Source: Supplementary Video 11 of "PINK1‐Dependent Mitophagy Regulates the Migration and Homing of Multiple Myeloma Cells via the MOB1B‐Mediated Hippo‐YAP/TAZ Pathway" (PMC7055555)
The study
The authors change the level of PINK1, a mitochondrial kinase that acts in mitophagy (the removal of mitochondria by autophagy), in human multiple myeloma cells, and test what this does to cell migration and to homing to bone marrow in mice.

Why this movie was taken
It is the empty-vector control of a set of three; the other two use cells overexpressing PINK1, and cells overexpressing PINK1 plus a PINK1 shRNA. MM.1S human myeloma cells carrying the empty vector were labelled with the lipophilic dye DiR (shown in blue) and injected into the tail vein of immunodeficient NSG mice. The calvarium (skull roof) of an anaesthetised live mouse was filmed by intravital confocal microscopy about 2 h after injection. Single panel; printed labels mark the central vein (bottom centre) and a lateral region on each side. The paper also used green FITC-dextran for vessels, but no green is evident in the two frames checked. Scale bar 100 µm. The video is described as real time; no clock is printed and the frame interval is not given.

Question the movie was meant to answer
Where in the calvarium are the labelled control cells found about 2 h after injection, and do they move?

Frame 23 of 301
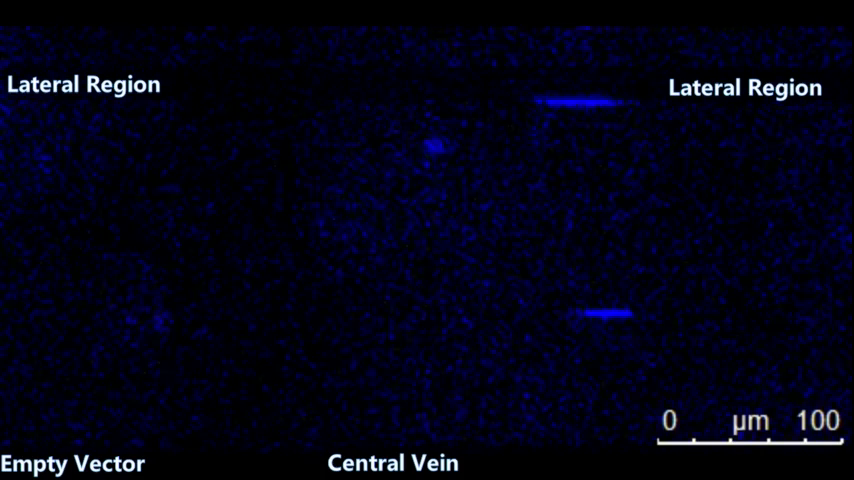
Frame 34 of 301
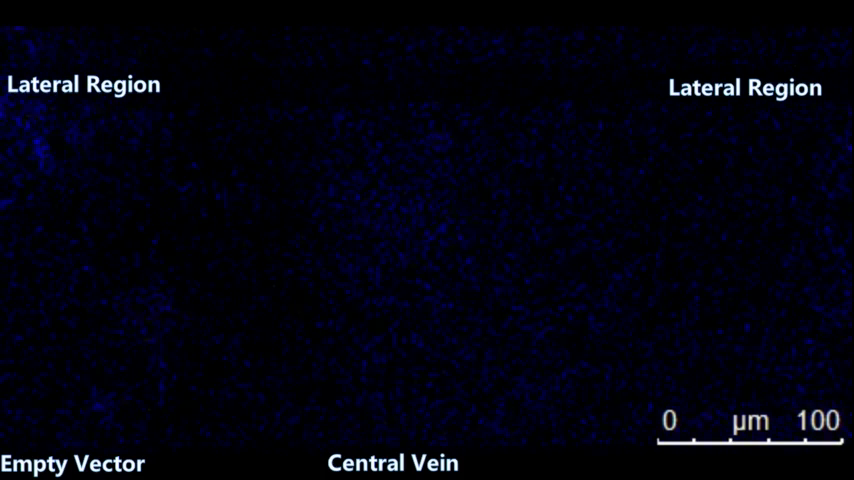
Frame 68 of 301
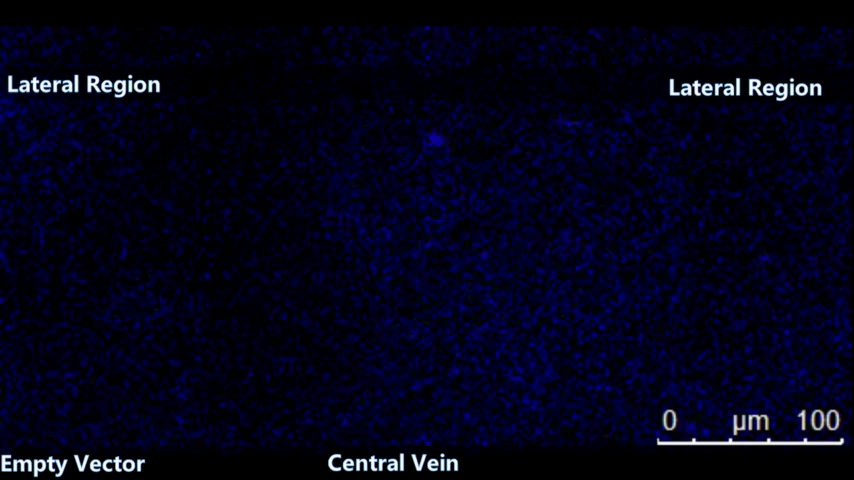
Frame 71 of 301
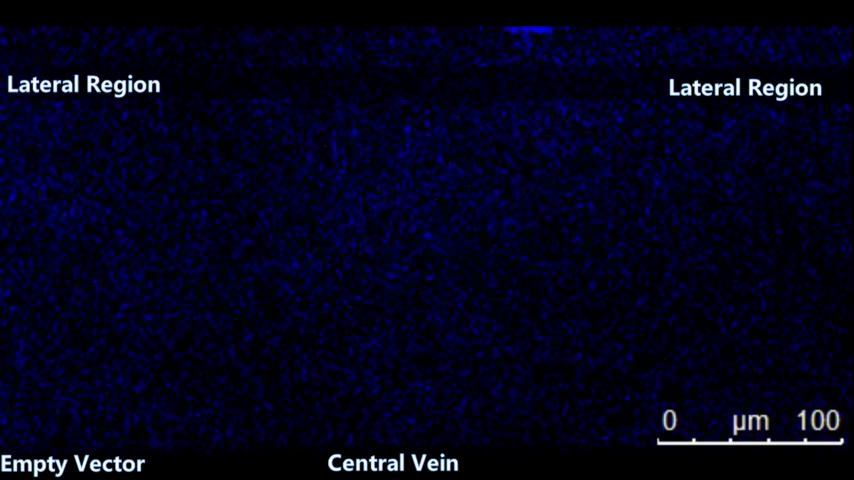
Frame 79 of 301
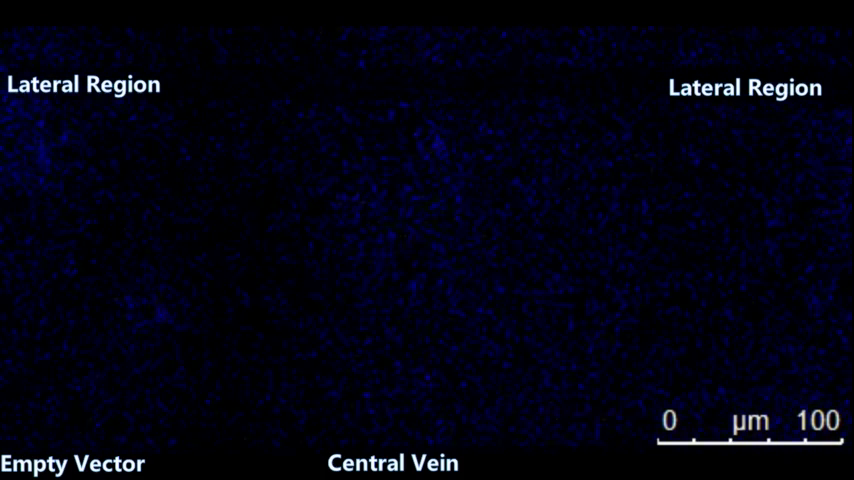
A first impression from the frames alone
The long thin streaks are hard to explain as cells smeared by flow along the scan line. Seen: streaks up to about 47 µm long and only 3–5 µm thick. The notes call them flowing cells smeared during the scan. Inference: if the film is real time at 25–30 images per second and the roughly 230–250 µm field height fills one scan, the beam crosses 4 µm in about half a millisecond. A 12 µm cell would then have to move some 35 µm along the line, which is tens of mm/s and implausible for a skull vein. Flow against the slow scan could thin a cell but not lengthen it along the line. Other explanations are several cells abreast, a deformed cell or clump, detector tailing, or a scan much slower than the playback. The last would invalidate every speed in my notes.

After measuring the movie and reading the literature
Streaks look like cells flattened by the scan
Most of the bright horizontal dashes in the skull vein are about one myeloma cell wide but too thin, as expected if fast-flowing cells are flattened by the microscope's downward scan; three of 34 are too long for that alone, and neither flow speed nor scan settings could be checked.

What cannot be tested comes first. The film carries no scan settings, and flow direction and speed in the vein could not be measured: only two same-column links between consecutive images were found. The mechanism below is inferred from shapes.

The dashes are real. In the control film 36 bright events occur in the vein, each in one distinct image, and 26 are more than twice as wide as tall. Synthetic cells placed in real quiet frames were recovered 59-60 times in 60 with nearly correct size, tall shapes included, so thinness is not a measuring error. The reader's long streak in frame 23 is 38 µm at half height and 48 µm overall, but it is extreme: 3 of 34 non-flash events exceed 25 µm.

The median event is 13 µm wide, about one myeloma cell, and 4.3 µm tall. For most events height is missing rather than length added. A slow scan crossing a cell that moves fast along a vertical vein does this: a simulated 13 µm cell keeps its width and drops to about 5 µm tall at 5-11 mm/s, depending on direction, if playback is 30 fps. The relation is published for red cells, and all three montages show a vertical central vein. The rescue film repeats the shape in 23 of 38 events; the overexpression film has no passing cells to test.

Some measurements go against this. At matched brightness here, passing cells are not only thinner but wider than persistent spots (10.9 v 7.1 µm; 14.4 v 7.6), although 16 of 30 such detections are one spot. In the rescue film widths match in two of three brightness bins and heights are lower in two of three. Four round vein cells here also last one image, and seven rescue streaks are lateral. I put thinning at 75% for the typical streak. Blur and saturation probably add width.

The reader was right that sideways flow cannot give the length: single rows hold the full streak, and 30 mm/s leaves row width unchanged in simulation. The reader was also right that thinning cannot lengthen. What was missed is that only three events need lengthening. For those, clumps or neighbours lead without proof.

A much slower scan is unlikely but open. The whole field brightens every 23-25 images, as breathing would; that is an inferred clock, and the paper gives only a Leica SP5 with line and frame averaging.

The outcome is an ordinary scanning distortion: these films should not be read for cell shape or speed.

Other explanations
1) Smear along the line by flow: about 3%. Single rows carry the full length; simulated 30 mm/s sideways leaves row width 13.0 µm and gives a slanted shape 115 µm across. The reader was right here. 2) Scan much slower than playback: about 10%. For: no metadata. Against: whole-field flashes every 23-25 distinct images (frames 19, 73, 122, 172, 224, 278), like breathing; 35/min at 30 fps. Movie 12 flashes every 40-41 images; movie 13 is less regular, with extra peaks. That the flash is breathing is inferred. 3) Cells abreast or a clump: leading reading for the 3 of 34 over 25 µm; no resolved sub-cells; not needed for the median. 4) Defocus or saturation widening: likely contributes; width rises with brightness (rho 0.47 here, 0.69 movie 13), and could account for the extra width in point (a). Against: f23 upper is dimmer than the lower streak yet longer. 5) Detector tailing: about 5%; edge tails mostly 1-6 µm (9 µm once), on either side; the saturated f27 cell stays 14 µm wide. 6) Cell stretched by shear: about 5%; it should lengthen along the vertical flow, yet only 1 of 36 is taller than wide, and tall shapes are detectable.

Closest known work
PMC6610068 (opened in passages): apparent red-cell size in laser scanning shrinks when scanning against flow and grows with it; tested in anaesthetised mouse brain vessels. Same: distortion and equation. Differs: one-dimensional scans of red cells along a vessel; here the slow axis of a full-frame film of tumour cells. Nothing new in principle is left; only the instance, and the unexplained width of 3 of 34 events. PMC9191662 (opened in passages): flow up to 49 mm/s in a cortical arteriole, slower in venules; no skull-vein value. PMC7677561 (opened in passages): studies myeloma circulating cells and says clusters in general are under 10% of single cells; no cell shapes imaged. PMC7055555 is the source. Other hits: openings only.

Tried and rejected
My first statement that persistent spots are round, as proof against display stretch, was too broad: 1.10 median ratio here but mostly one spot, 1.26 in movie 13; injection supports the measurement, not the display geometry. Noise: no streak-shaped events at the sides here or in movie 12, though 7 lateral in movie 13. Vein cells tracked between images: 2 same-column links in each movie, no speed or direction. Frame-averaging double images: events per image near random here (variance/mean 1.13), 1.31 in movie 13, so not excluded there. Height by position across the vein: no useful profile. First loose detector was dominated by noise.

